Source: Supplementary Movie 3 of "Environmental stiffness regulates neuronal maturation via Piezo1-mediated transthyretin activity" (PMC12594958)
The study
The authors grow primary hippocampal neurons from E17-18 rat embryos on soft (about 0.1 kPa) or stiff (about 10 kPa) polyacrylamide gels coated with poly-D-lysine and laminin, and test whether substrate stiffness and the mechanosensitive ion channel Piezo1 affect how the neurons mature electrically.

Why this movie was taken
It is one of four example movies covering control and Piezo1-knockdown neurons on soft and stiff gels. This one shows Piezo1-knockdown neurons (CRISPR-Cas9; which of the two guide sets is not stated) on a soft gel after 7 days in culture. Editing was partial, so the cells are a mixed population. The cells are loaded with the calcium dye Rhod-4, and its fluorescence intensity is colour-coded (dark blue background, green to yellow where brighter); a change in calcium appears as a colour change in that cell. Single panel, 63x widefield objective, one frame every 80 ms for about 40 s, played at 4x speed. No clock is printed. Scale bar 10 µm.

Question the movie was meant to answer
Do these neurons show spontaneous calcium changes during the recording, and if so, in which cells and when?

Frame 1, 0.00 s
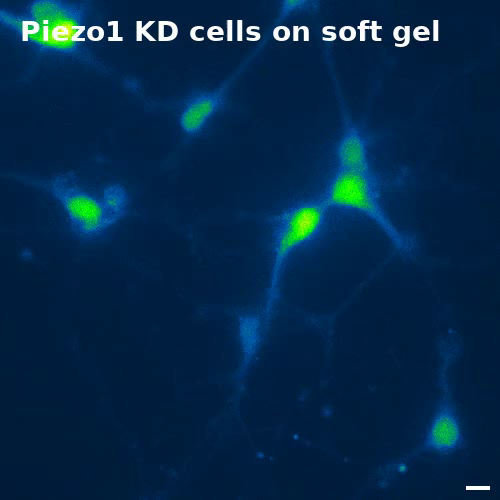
These rat hippocampal neurons, a week in culture, are at the stage of building excitability: adding sodium, potassium and calcium channels and forming their first synapses. When such a neuron fires, depolarisation opens voltage-gated calcium channels and calcium enters within milliseconds; pumps, exchangers and buffers then clear it over hundreds of milliseconds to seconds. Rhod-4 brightens when it binds that calcium, so it reports spiking indirectly, and release from internal stores could also raise it. Piezo1, a cation channel opened by membrane tension, may link gel stiffness to this maturation. Here it is knocked down on a soft gel, but only partially, so any given cell may still carry the channel. The recording asks which cells, if any, become active without stimulation.

The neurons have already polarised into compact somata with tapering processes, and a few thin neurites span the gaps between them. Three somata sit close together, two with strong signal and one weaker, while a cell body near the process descending from this group is barely above background. These differences could reflect resting calcium, dye loading or soma thickness, since widefield light sums through depth. One frame cannot separate a resting cell from one caught mid-transient, so this is only the baseline for comparison.

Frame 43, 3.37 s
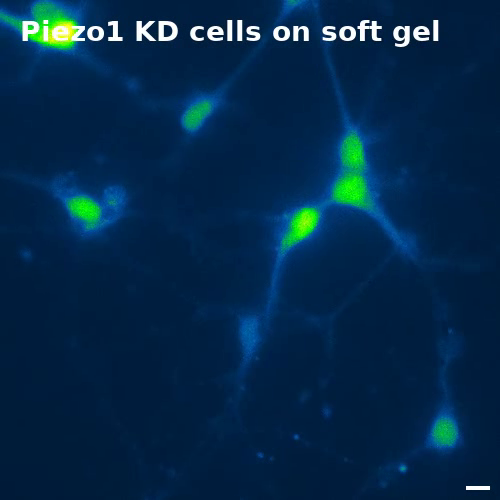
The upper neuron of the three-soma group has just become active without stimulation. Its Rhod-4 signal is flat until 3.21 s, then climbs over the next frames and is about halfway up at 3.37 s, still rising. A rise this fast, in the soma and its ascending process together, fits a spike or short burst opening voltage-gated calcium channels across the cell. Slow release from stores fits less well, though calcium imaging alone cannot exclude it.

The process leaving the middle soma on its far side, and fine branches beyond it, brighten in the same frames, while the middle soma barely changes. The rise runs as a continuous strip from the upper soma along its neighbour's flank into that process, so the active neuron probably sends a neurite along its neighbour.

It is not the first cell to fire. The edge neuron, partly hidden by the caption, rises sharply in its soma and process at about 2.0-2.3 s and is already clearing. The third soma of the group makes a small step at 1.7 s, roughly 7% of its signal above background. The middle soma and the more distant ones stay quiet, so activity is scattered among a few cells. Whether any of them lost Piezo1 is unknown.

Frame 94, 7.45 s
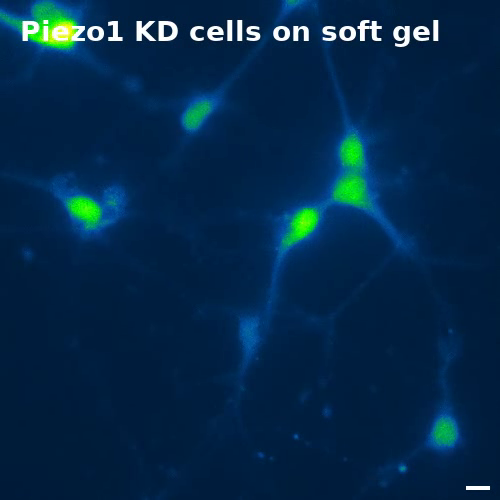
Firing has now appeared in a fourth cell. The left neuron, the soma surrounded by rounded bodies, jumps by about a quarter between 4.09 and 4.41 s and then clears slowly. The third soma of the three-soma group takes another small step at about 4.3 s, and the edge neuron fires again at about 6.5 s. All are sharp rises with slower falls, as expected when spikes let calcium in quickly and pumps and exchangers remove it slowly. The left and third cells rise within about 0.2 s of each other, which could be weak coupling or chance.

The upper neuron completes its rise at about 3.5 s and is in recovery by 7.45 s. Its neurites recover first: the process on the far side of the middle soma has lost half its rise within about 1.6 s, and nearly all by 7.45 s, when the upper soma still keeps about 70%. Thin neurites have much membrane per unit volume, so pumps and exchangers can empty them faster than a soma. Calcium binding by the dye, or continued low-rate firing, could also prolong the somatic signal. The nuclear envelope is a less likely cause, since in hippocampal neurons it does not measurably slow calcium leaving the nucleus (PMC1950097).

The middle soma shows no transient of its own.

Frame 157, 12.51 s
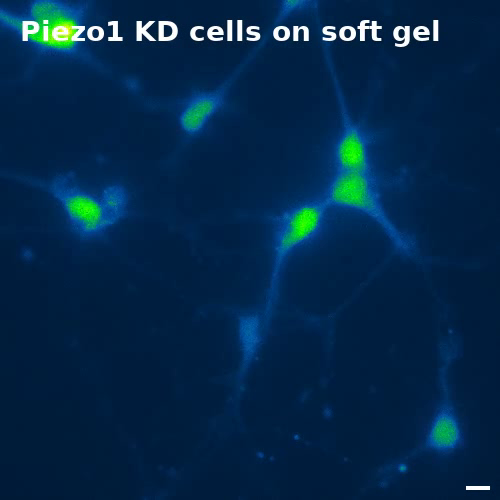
The upper neuron has fired again before clearing its first calcium load. Its soma fades until about 10.0 s, then rises over about 0.3 s to a higher level than its first peak, because the new entry adds to what remained. The step itself is about two-thirds of the first, probably reflecting fewer spikes, and the soma is still above its 7.45 s level at 12.51 s.

The ascending process, the process on the far side of the middle soma and the same fine branches all brighten in this interval, and the far process dims again within two to three seconds while the soma stays bright. This repeated pattern strengthens the idea that the upper neuron has a neurite there. A second rapid rise also favours repeated spiking over one slow release from stores.

Two other cells fire close to it: the third soma steps up slightly at about 9.9 s and the edge neuron fires its third transient at about 10.45 s. Three onsets within about 0.6 s might mean weak synaptic drive, but these cells fired apart earlier, so coincidence remains reasonable. The left neuron only recovers, and the middle soma keeps sinking without a clear transient of its own.

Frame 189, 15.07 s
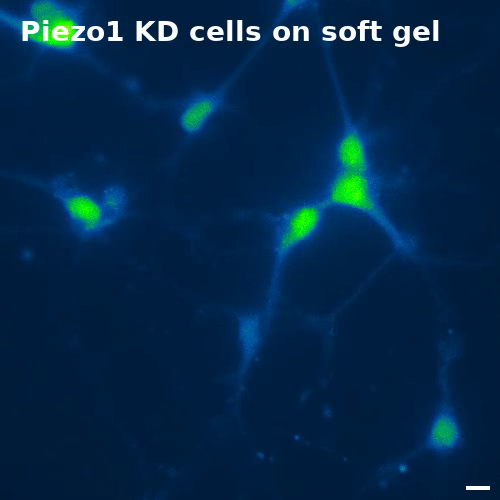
The middle neuron of the three-soma group has now become active on its own account, joining the upper, third, left and edge cells. Its Rhod-4 signal sinks slowly until 14.91 s, then climbs steeply and is still rising at 15.07 s, which fits spike-driven calcium entry. Its tapering process brightens in the same step, as does a thin neurite it sends toward and along the flank of the third soma, so calcium rose along the arbor as well as in the soma.

The branches separate the two cells. This event lights a fine branch that arcs from the end of the tapering process back toward the lower part of the process descending from the third soma. The upper neuron's events lit others, running outward and toward the lower distant neuron. The tapering process therefore probably carries neurites of both cells bundled together.

The upper soma was fading and shows no clear new rise, so the two cells are not locked in step here. Delayed synaptic drive or independent firing could explain this. The left, edge and more distant somata do not join the event.

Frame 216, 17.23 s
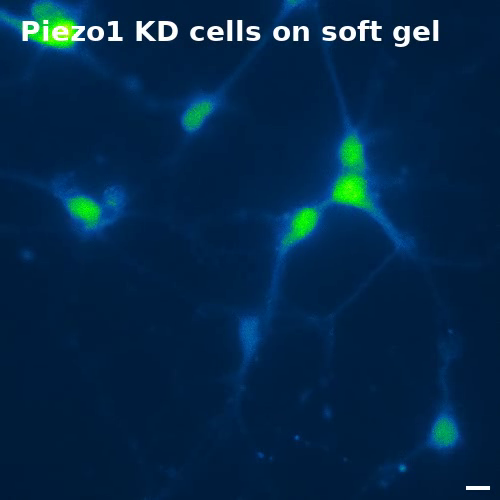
The middle neuron completed its rise by 15.15 s and is now slowly clearing calcium. The rim of its soma and its tapering process peak at once and then decline, while the somatic centre climbs a little further until about 15.6 s before fading slightly by 17.23 s. This order fits calcium entering at the membrane and spreading inward, probably into the nucleus, which calcium enters freely in hippocampal neurons (PMC1950097), although a few further spikes could also contribute. The upper soma shows no clear new rise, so the middle cell's event has not visibly re-excited it.

The edge neuron, partly hidden by the caption, fires its fourth transient, brightening in its soma and adjoining process between about 16.6 and 16.9 s. The rapid, shared rise fits spiking in that cell. With more than a second separating it from the middle cell's onset, independent firing is more likely than direct synaptic relay. The third, left and other clear somata show no transient of their own.

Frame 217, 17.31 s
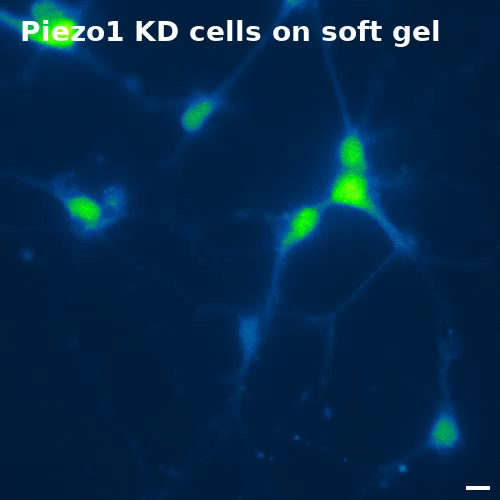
The middle neuron has just begun a second calcium rise. In this single 80 ms step its somatic Rhod-4 signal jumps by about 15% above background, several times its usual frame-to-frame flicker, and its tapering process and the arcing fine branch beyond it brighten in the same frame. A simultaneous jump in soma and neurites fits a spike or short burst opening voltage-gated calcium channels across the cell, before the load from about 15 s has been cleared. This is only the foot of the event, so its full size cannot yet be judged.

The edge neuron remains raised, as expected because somatic clearance takes far longer than 80 ms. The upper soma changes only marginally and the third soma and the other clear cells show no obvious jump, so there is no evidence of wider recruitment at this moment.

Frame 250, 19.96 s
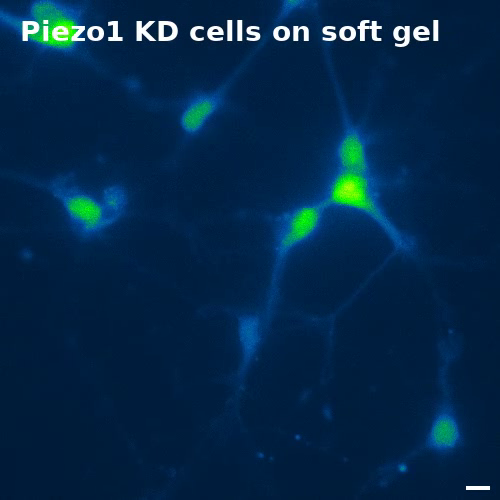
The middle neuron has fired again on top of its uncleared calcium load: the rise that began at 17.31 s is complete by about 17.55 s. The step is strong in the somatic centre, and the tapering process, the arcing branch beyond it and the neurite along the third soma brighten with it. A rise within about 0.3 s again fits spike-driven calcium entry adding to what remained from about 15 s. Repeated firing faster than somatic clearance would make calcium accumulate in this way.

The soma then declines steadily to 19.96 s, losing about a third of the new step, while the process loses most of its own, the same neurite-first recovery as before. The upper neuron shows no sustained rise and slowly dims, so its neighbour's second event has not clearly re-excited it. The edge neuron is past its peak and recovering. The third soma brightens only along the flank where the middle cell's neurite passes, not as a whole, and the left and distant cells show no transient.

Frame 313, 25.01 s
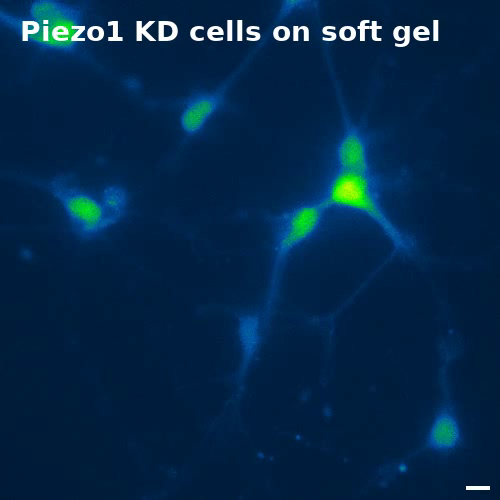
The middle neuron keeps firing, and this is what holds its calcium high. Its soma jumps at about 20.0 s, declines for three seconds, then jumps again between 23.25 and 23.4 s and is declining once more at 25.01 s. Its tapering process rises with each jump and falls faster than the soma, so these are fresh calcium entries along the arbor rather than flicker or slow release into the soma alone.

The apparent plateau is therefore a sawtooth: about three seconds between events is too short for pumps and exchangers to clear the soma, so each entry starts from a raised level. The steps are smaller than the one at about 17.3 s. That could mean fewer spikes, but dye nearing saturation or the non-linear display would also shrink them.

The upper neuron and the left neuron continue slowly downward, with no new rise, so the middle cell's repeated firing is not visibly driving them. The edge neuron recovers without an event. The third soma and the distant cells show no clear transient of their own; dye bleaching may contribute to the gradual fading across the field.

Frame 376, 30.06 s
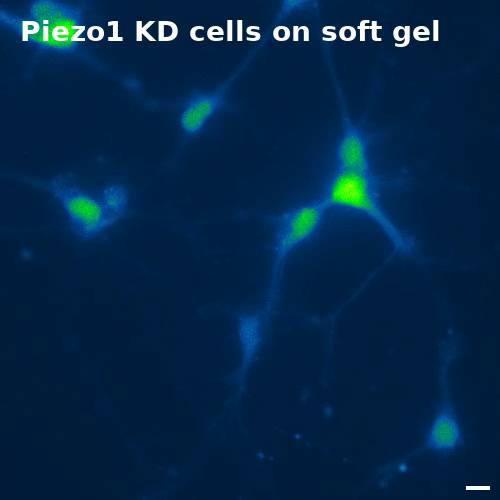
The middle neuron fires again at about 26.0-26.2 s and then goes longer without an event than in the preceding ten seconds. Its soma and tapering process step up together, a smaller rise than those before it, and both then decline steadily to 30.06 s. With no visible fresh entry for almost four seconds, extrusion by pumps and exchangers outpaces influx, and the load built up by repeated firing begins to fall. Bleaching may add a little, since quiet cells dim faintly, but the middle soma falls much faster than they do.

The edge neuron fires twice, at about 25.7 s and again at about 28.05 s, each time in its soma and adjoining process together; the second comes before the first has cleared. Part of this soma lies behind the caption, but the visible rim and the process report the same events. The edge cell's first rise precedes the middle cell's by about 0.35 s, yet its second has no partner there, so the two are not consistently locked. The upper and left neurons continue down and the third and distant somata show no clear event.

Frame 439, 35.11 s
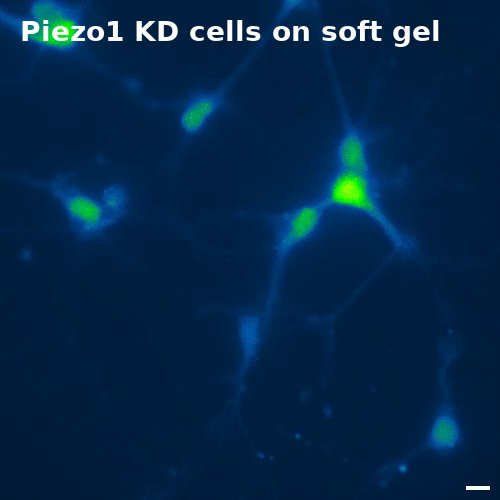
The middle neuron has resumed firing, with two transients in these 5 s. Its soma jumps at about 30.5 s, falls back to about the level it had at 30.06 s, and jumps again at about 33.4 s. Its tapering process rises in the same frames and recovers faster each time. By 35.11 s the soma is clearing again but stands above its 30.06 s level, so calcium stays high because entry recurs every few seconds, not because clearance has stalled. Each rise takes only about 0.2-0.3 s, which again fits spike-driven entry.

The edge neuron fires once, at about 32.4 s, with a smaller rise than its early events, about a second before the middle cell's second one. That lag differs from their earlier ones, so a fixed synaptic link between them is not supported.

The upper and left neurons fade only slightly, and the distant cells show no jump. Activity therefore continues in two cells without spreading into a visible network burst, and the movie does not show whether Piezo1 loss plays any part in that.

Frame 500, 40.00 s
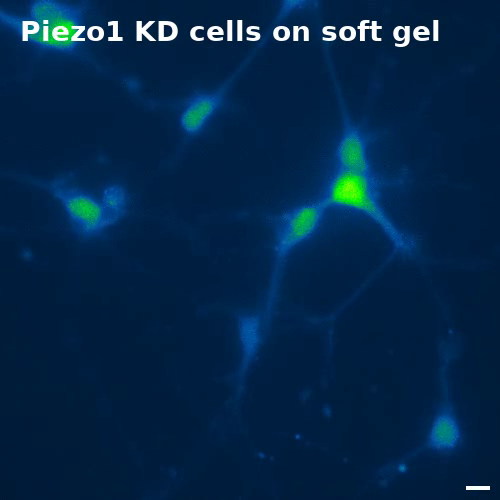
The middle neuron ends the recording by firing once more. After its longest pause since it began, about six seconds in which its soma and neurites clear steadily, its signal jumps at about 39.6 s and stays raised to 40.00 s, with the tapering process rising too. The movie ends before this load can recover. The edge neuron fires its eighth transient at about 36.8 s and is clearing again. The upper, left, third and distant cells show no clear event.

Over 40 s, then, five neurons showed spontaneous calcium rises: the edge cell eight times from about 2 s, the middle cell eight times from about 15 s, the upper cell twice from about 3.2 s, the left cell once at about 4.1 s, and the third soma three small steps before 10 s. Their offset timing suggests mainly independent firing, with coincidences no more frequent than chance would give, though weak synaptic drive remains possible. Because editing was partial and this is one field, the movie shows that this mixed population can be active, not what Piezo1 contributes.

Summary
Hippocampal neurons one week in culture can fire without stimulation. Depolarisation opens voltage-gated calcium channels, calcium enters quickly and Rhod-4 brightens. Pumps, exchangers and buffers then clear the load more slowly.

Five neurons showed such events. The partly hidden edge neuron fired eight times, at about 2.0, 6.5, 10.45, 16.7, 25.7, 28.05, 32.4 and 36.8 s. The upper neuron of the three-soma group rose at 3.2–3.5 s and again at 10.0–10.4 s, then faded close to its starting level. The left neuron rose once, at 4.1–4.4 s. The third soma took three small steps, at about 1.7, 4.3 and 9.9 s. The middle neuron fired eight times, at about 15.0, 17.3, 20.0, 23.3, 26.1, 30.5, 33.4 and 39.6 s, each time before the previous load had cleared. Neurites generally recovered before somata.

Fast rises, mostly within about 0.3 s, favour spiking over slow store release, but calcium imaging alone cannot prove it. The staggered onsets suggest mostly independent firing, though weak synaptic drive remains possible.

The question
Yes: spontaneous calcium changes occurred, and in most of the clearly visible cells. The upper, left, middle and edge neurons answer clearly. The edge cell's size of response is uncertain because the caption covers part of it, but its visible rim and process agree on timing. The third soma's steps are small but involve the whole soma. Three somata showed no rapid rise: the elongated one between the edge cell and the group, the lower distant one, and the faint one beside the descending process. Small events could be missed. A control field on a soft gel, in a companion movie, shows similar repeated transients, and a control field on a stiff gel shows none. One field of partially edited cells cannot show Piezo1's effect or which cells lost it.

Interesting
The middle neuron kept a high somatic calcium load for 25 s. Repeated firing every two to six seconds explains this directly: each rise adds to an uncleared remainder, giving a sawtooth rather than a plateau. The steps become smaller after the second. I am confident of the repeats, but not of why they shrink; fewer spikes, dye saturation and the display scale are all possible. Simultaneous patch recording would separate these.

The process beyond the middle soma probably bundles neurites of two cells. The upper cell's events light branches running outward and toward the lower distant neuron, whereas the middle cell's events light a branch arcing back toward the process descending from the third soma. The difference repeats for both cells. Filling each cell with a different dye, or stimulating one alone, would test it.

The third soma loses about 55% of its signal above background over the recording, interrupted by its small steps, whereas the three quiet somata lose about 13–32%. It may be clearing calcium from activity before recording as well as bleaching. The decline is clear, but its cause is uncertain. A longer recording with a ratiometric indicator would distinguish them.

